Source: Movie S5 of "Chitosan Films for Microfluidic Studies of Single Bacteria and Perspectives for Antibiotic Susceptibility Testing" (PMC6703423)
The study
The authors coat glass slides with thin films of chemically defined chitosan (a polysaccharide), mount them as the floor of microfluidic channels, and film single bacteria on them to test whether the coatings are suitable for live imaging and antibiotic testing.

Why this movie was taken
Most of the work uses Escherichia coli; here a second pathogen, Klebsiella pneumoniae, is put on one of the coatings, called C5 (degree of acetylation 52.2%, 156 kDa; the text gives a 66 nm film for this species). Exponential-phase cells in LB medium were loaded, spun gently onto the surface and rinsed; no antibiotic is mentioned for this movie. The strain is not stated. Single panel, phase contrast, 100× objective, no fluorescent marker; cells appear dark on grey. Methods give 25 °C. The printed clock runs from 0 to 180 min over 91 frames, so about 2 min per frame. No scale bar is visible in the first and last frames.

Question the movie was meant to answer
How do K. pneumoniae cells behave on this coating over time, in attachment, shape and number?

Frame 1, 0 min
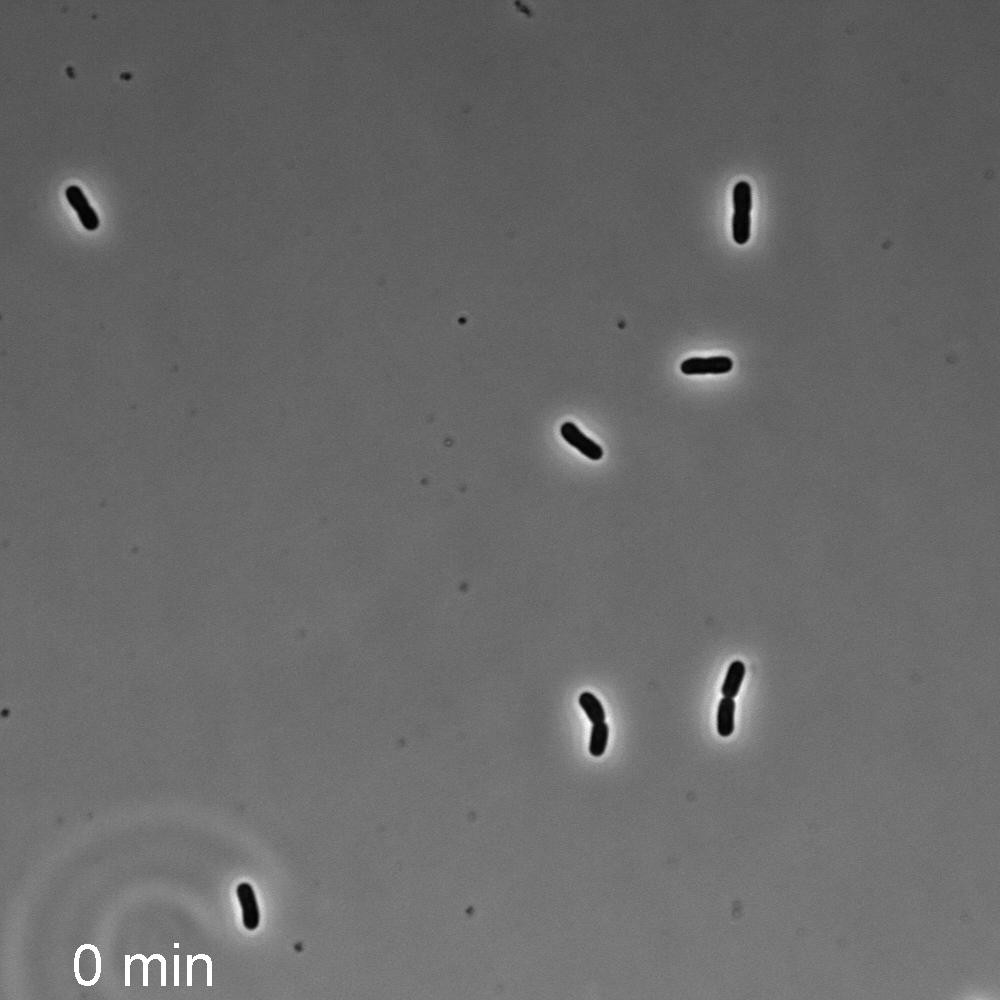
*Klebsiella pneumoniae* is a Gram-negative rod without flagella, usually wrapped in a polysaccharide capsule. It grows by inserting new peptidoglycan along its side wall, then divides when the FtsZ ring directs construction of a septum at midcell. Here the cells rest on chitosan, whose free amines can carry positive charge and attract the negatively charged lipopolysaccharide and capsule. That attraction could hold a cell in place, but in other settings chitosan can also damage bacterial envelopes. About half of C5's amines are acetylated, which lowers its charge, and near-neutral LB would lower it further. The movie therefore tests whether the film can hold cells, and their daughters, without stopping growth.

At the start, the population is sparse and was evidently cycling when loaded. Of seven well-separated rods or pairs, the two lower pairs are at or near the end of division, with deep clefts between sister cells; one pair is already bent at the junction. The upper right rod has a clear midcell constriction, the horizontal one a shallower one, and the shorter rods are probably earlier in the cycle. All are uniformly phase-dark, so their cytoplasm is dense and there is no sign of lysis. They lie flat and in focus, consistent with attachment, but one frame cannot show how firmly they are held or whether they are still growing.

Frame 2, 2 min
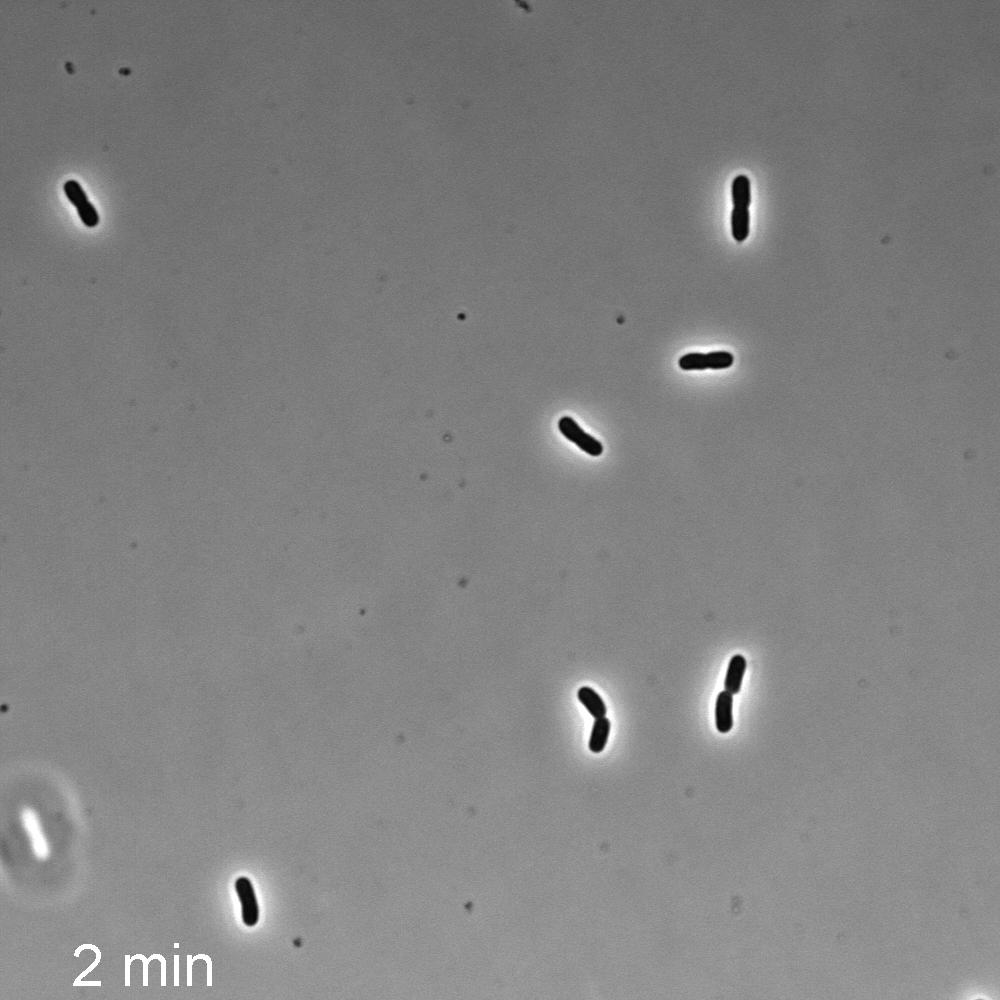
The attached cells are still moving through the cell cycle, an early sign that C5 holds *K. pneumoniae* without halting growth. Several rods look slightly longer, though over 2 min a small focus change could contribute. Midcell constrictions are clearer in the upper right, horizontal and upper left rods, as expected if septal wall synthesis is drawing the envelope inward. In the two lower pairs, the sisters bend more sharply or slip slightly sideways at their junction, probably because the last shared wall is being cut while each cell elongates against a surface that restrains it. All seven rods or pairs otherwise keep their places relative to the surface specks, so the small common shift is stage drift, not detachment.

A rod has also come into view at lower left. It is probably an unattached cell in the liquid above the film; its brightness and rings come from defocus and do not indicate lysis. Whether it will settle is unknown.

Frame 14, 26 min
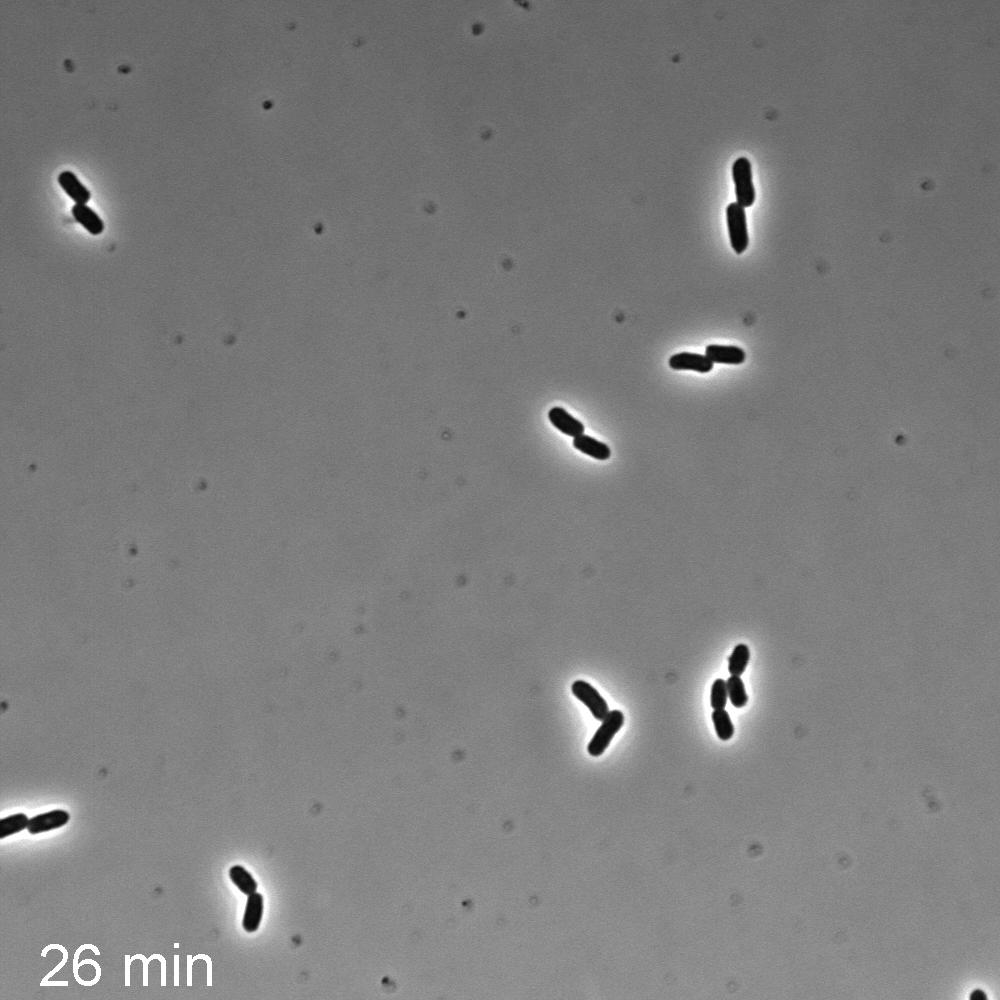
The population is growing and dividing on C5, so the film holds *K. pneumoniae* without blocking elongation, septation or sister separation. All five single rods have become cleft pairs, and the founders' combined outline area has increased by roughly 50-60%. If growth is exponential, mass is doubling in very roughly 40 min. The lower right pair has divided again into four short cells, while the neighbouring pair has only elongated. The sisters there were shorter at the start, so probably earlier in their cycle.

Sisters stay close after division, but their joined ends slip past each other or hinge. Elongating cells pushing at the shared end while adhesion resists outward sliding would do this; the lower right sisters now lie partly side by side.

The floating rod probably landed within about 2 min: by 4 min a focused, already constricting rod lay near its position, turned to a new angle, and it has since divided. One of its daughters shows a small pale spot, an inclusion or local envelope change that phase contrast cannot distinguish.

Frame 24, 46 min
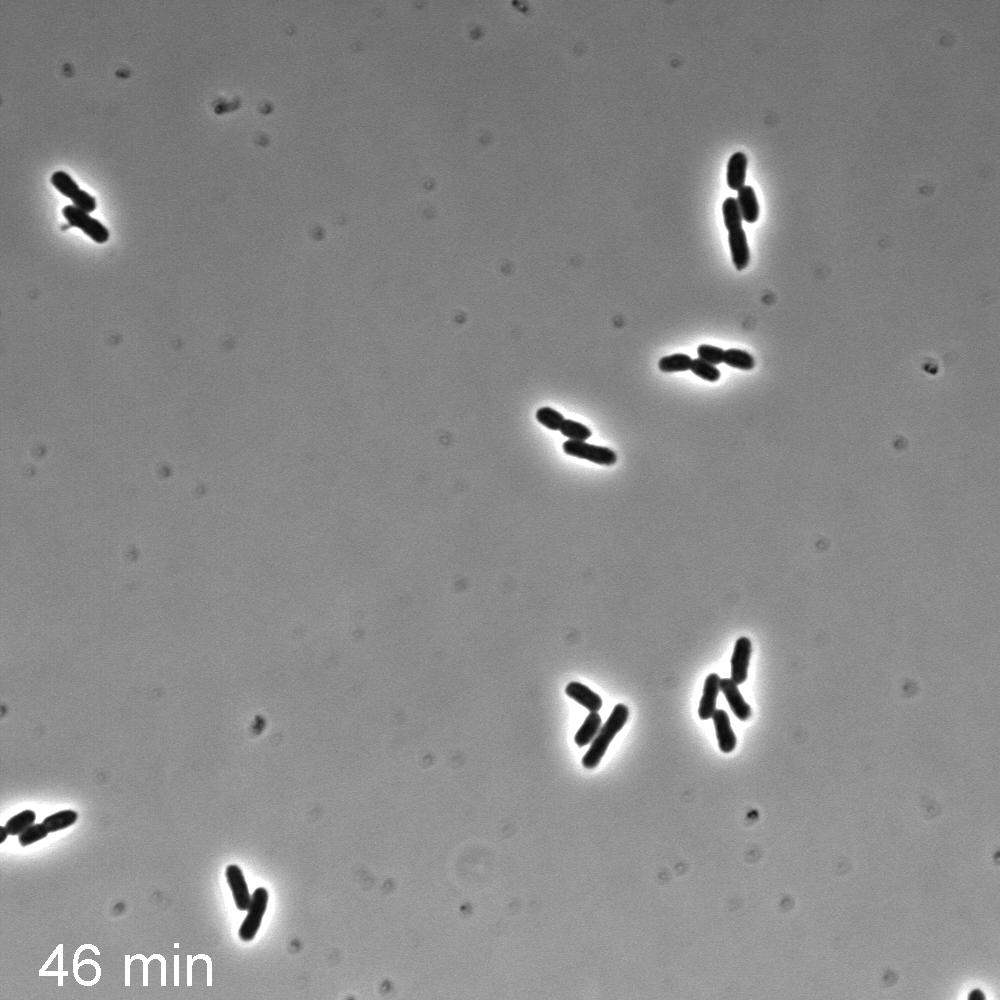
The microcolonies are starting another round of division, and adhesion is forcing new cells to fold alongside one another. Both sisters of the horizontal pair have split, giving four cells. One cell each in the upper right, upper left, diagonal and lower V-shaped groups has divided or is close to it. The lower right quartet has only elongated, each cell by roughly 40%, which supports the earlier doubling estimate of about 40 min and fits its recent division.

In the V-shaped group, the upper cell constricted and its inner daughter turned pale and blurred at the junction from about 32 to 44 min, then lay dark and flat alongside its aunt by 46 min. Its recovery argues against lysis. Probably, growth pressed it against that neighbour until it tilted off the film, then it pivoted and settled, so attachment seems to give locally without releasing cells. In *E. coli*, adhesion at the old pole matures within one cycle, which lets cells detached by growing neighbours stick again (PMC5856753).

The landed cell that had the pale spot has also divided, so whatever made the spot was not lethal.

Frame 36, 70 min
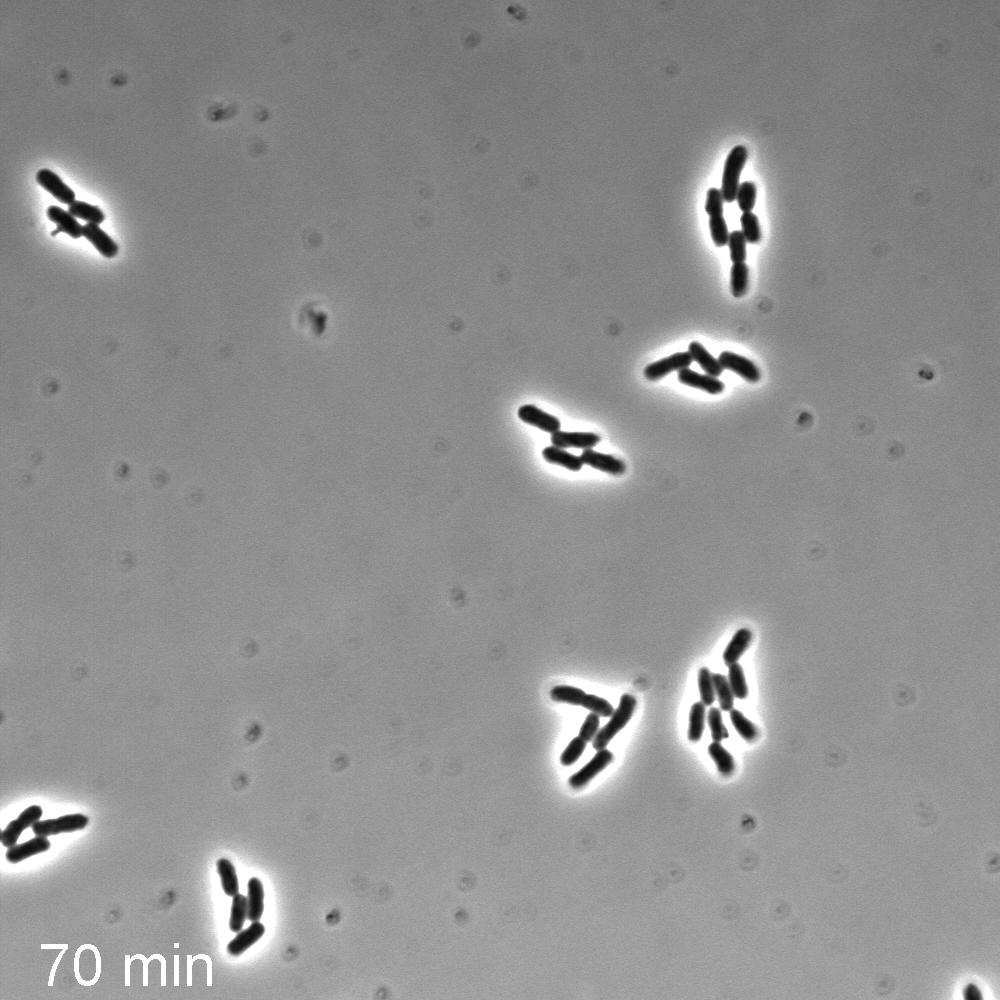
The microcolonies continue exponential growth on C5, with lineages out of phase. In the seven groups fully in view, the count rises from roughly 23 to 35 cells, allowing for ambiguous clefts, which again fits a doubling time near 40 min. The lower right quartet becomes eight, its members dividing over roughly 10 to 15 min instead of together. The horizontal quartet, having just divided at 46 min, only elongates.

In the upper right group, three of the four cells have divided or are nearly split, but the top one has grown long and bent without a clear cleft. It is probably late in septation, since its length increase shows that growth continues.

Elongating sisters slide into four-cell arrays or bow apart around a gap, as in the upper right ring. In *E. coli*, stronger adhesion at old poles makes growing chains buckle this way; similar polar anchoring is plausible here but untested. The cells stay dark and in one layer, so the film still retains daughters as they rearrange.

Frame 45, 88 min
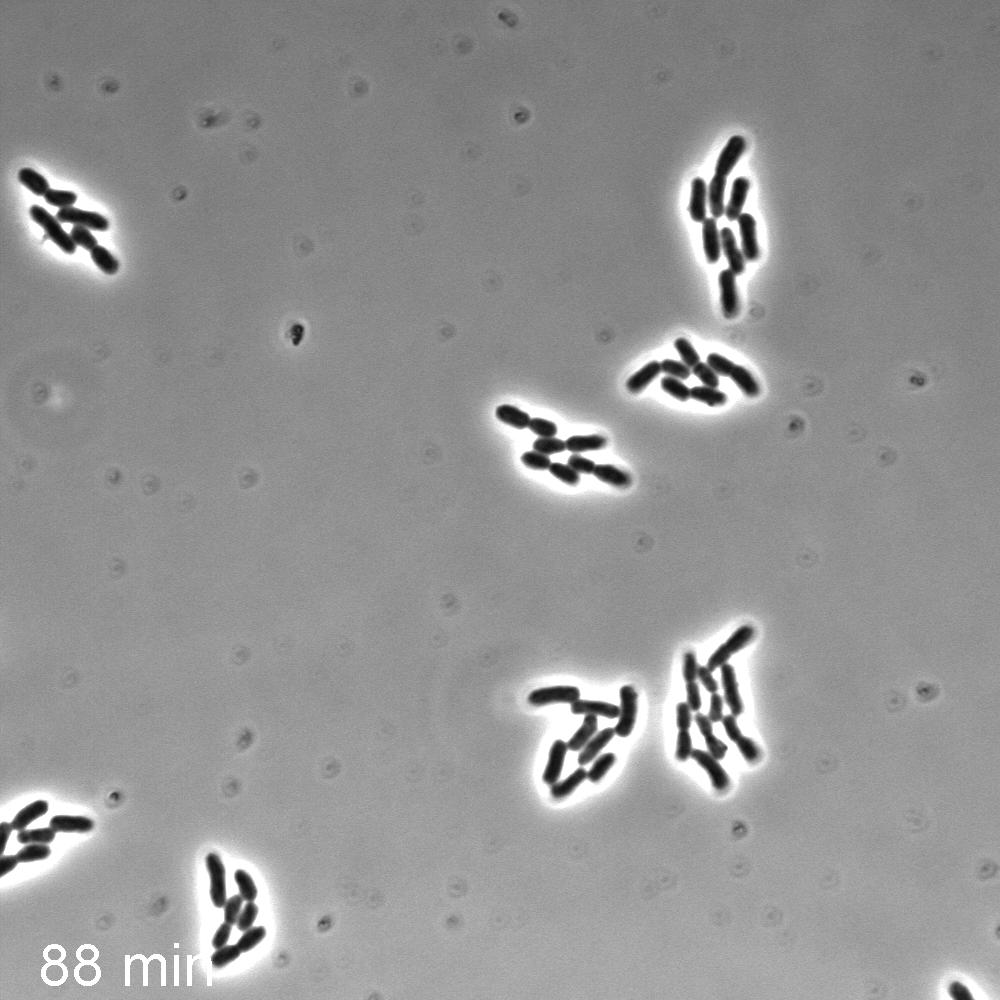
The two four-cell groups near the middle, horizontal and diagonal, now divide almost together: clefts begin at about 80 min, and each has eight cells by 88 min. Each group's four cells probably still share similar cycle timing because they descend from one rod only two divisions ago. For the horizontal group, the round that began near 46 min has taken about 40 min. Over the seven complete groups, the count rises from about 35 to 55, faster than that pace, probably because these bursts coincide.

In the upper right group, the long, bent top cell has split, supporting the earlier reading of late septation. Its recently divided neighbours mainly elongate and slide into the former central gap, so growth has turned an open ring into side-by-side packing. In the V-shaped group, a daughter of the long right-hand cell pivots nearly upright in the film plane after division, showing that adhesion still permits local rotation. Several lower right cells are constricting or newly split. All groups still lie flat, with no visible lysis.

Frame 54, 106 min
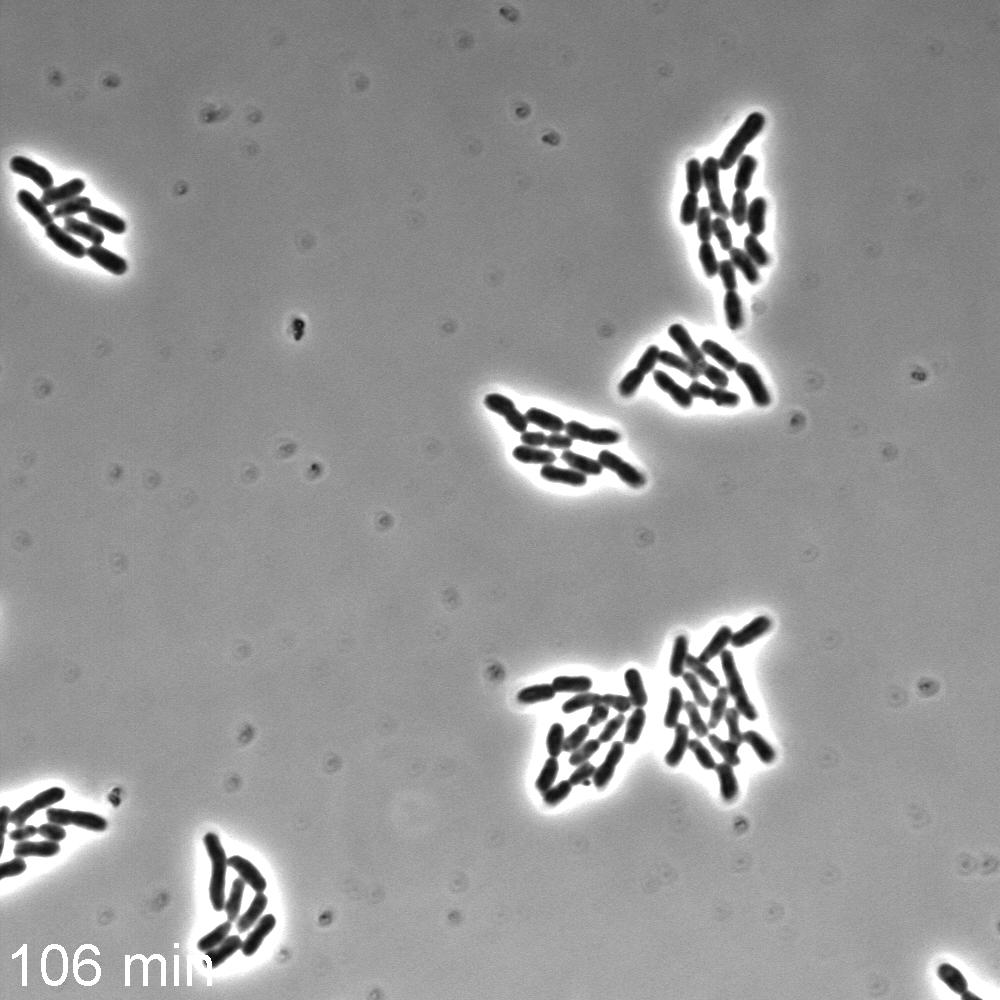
The population keeps doubling roughly every 40 min: the seven complete groups rise from about 55 to 75 cells in 18 min, close to what that pace predicts. Division has passed to other lineages. The V-shaped and upper right groups nearly double, from 8 or 9 cells to about 15 each, while the diagonal and horizontal groups, having divided near 88 min, mainly elongate. One central cell of the diagonal group is an exception, already split into two short cells.

In the V-shaped group, the daughter that pivoted upright has divided by about 100 min, so rotation on the film did not stop its cycle. The lower left group gains no clear new cells, but its long edge cell lengthens further, probably because septation lags behind growth.

Elongation also pushes colonies outward, bringing the upper right and horizontal groups almost into contact. Crowded inner cells look greyer, but overlapping phase halos can cause this, so it does not indicate lysis.

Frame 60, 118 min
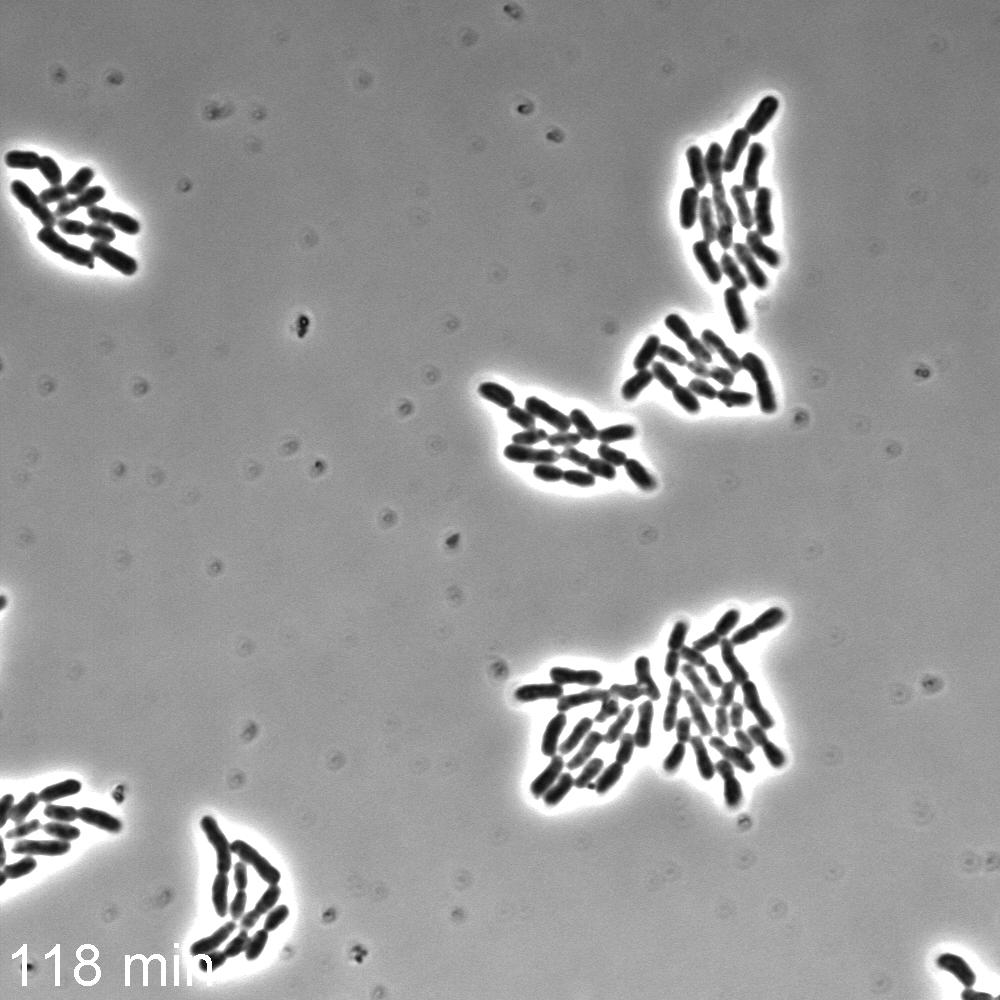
The division wave has returned to the horizontal and diagonal groups, which mostly elongated over the last interval. From about 112 min, clefts cut through most of their cells, giving roughly 15 each, about 30 min after their previous round began. Counts across the seven groups rose from about 23 at 46 min to 100-110 now, a doubling time of 33-35 min. The founders elongated at closer to 40 min, so growth may have quickened; either pace is brisk if the cells really are at 25 °C.

The long edge cell at lower left has split, supporting delayed septation rather than a division block. The V-shaped and upper right groups, having just divided, mainly lengthen; the V's two top sisters slide from end-to-end toward side-by-side, and the outermost shows a small pale spot of unknown nature.

Crowding begins to lift single inner cells. In the middle of the horizontal group a cell looks like a small ring at about 112 min, as a rod seen end-on would, and its surroundings are pale and blurred by 118 min. Growth has also brought the V-shaped and lower right groups almost into contact. The colonies still look essentially one layer thick, with no clear lysis or detachment.

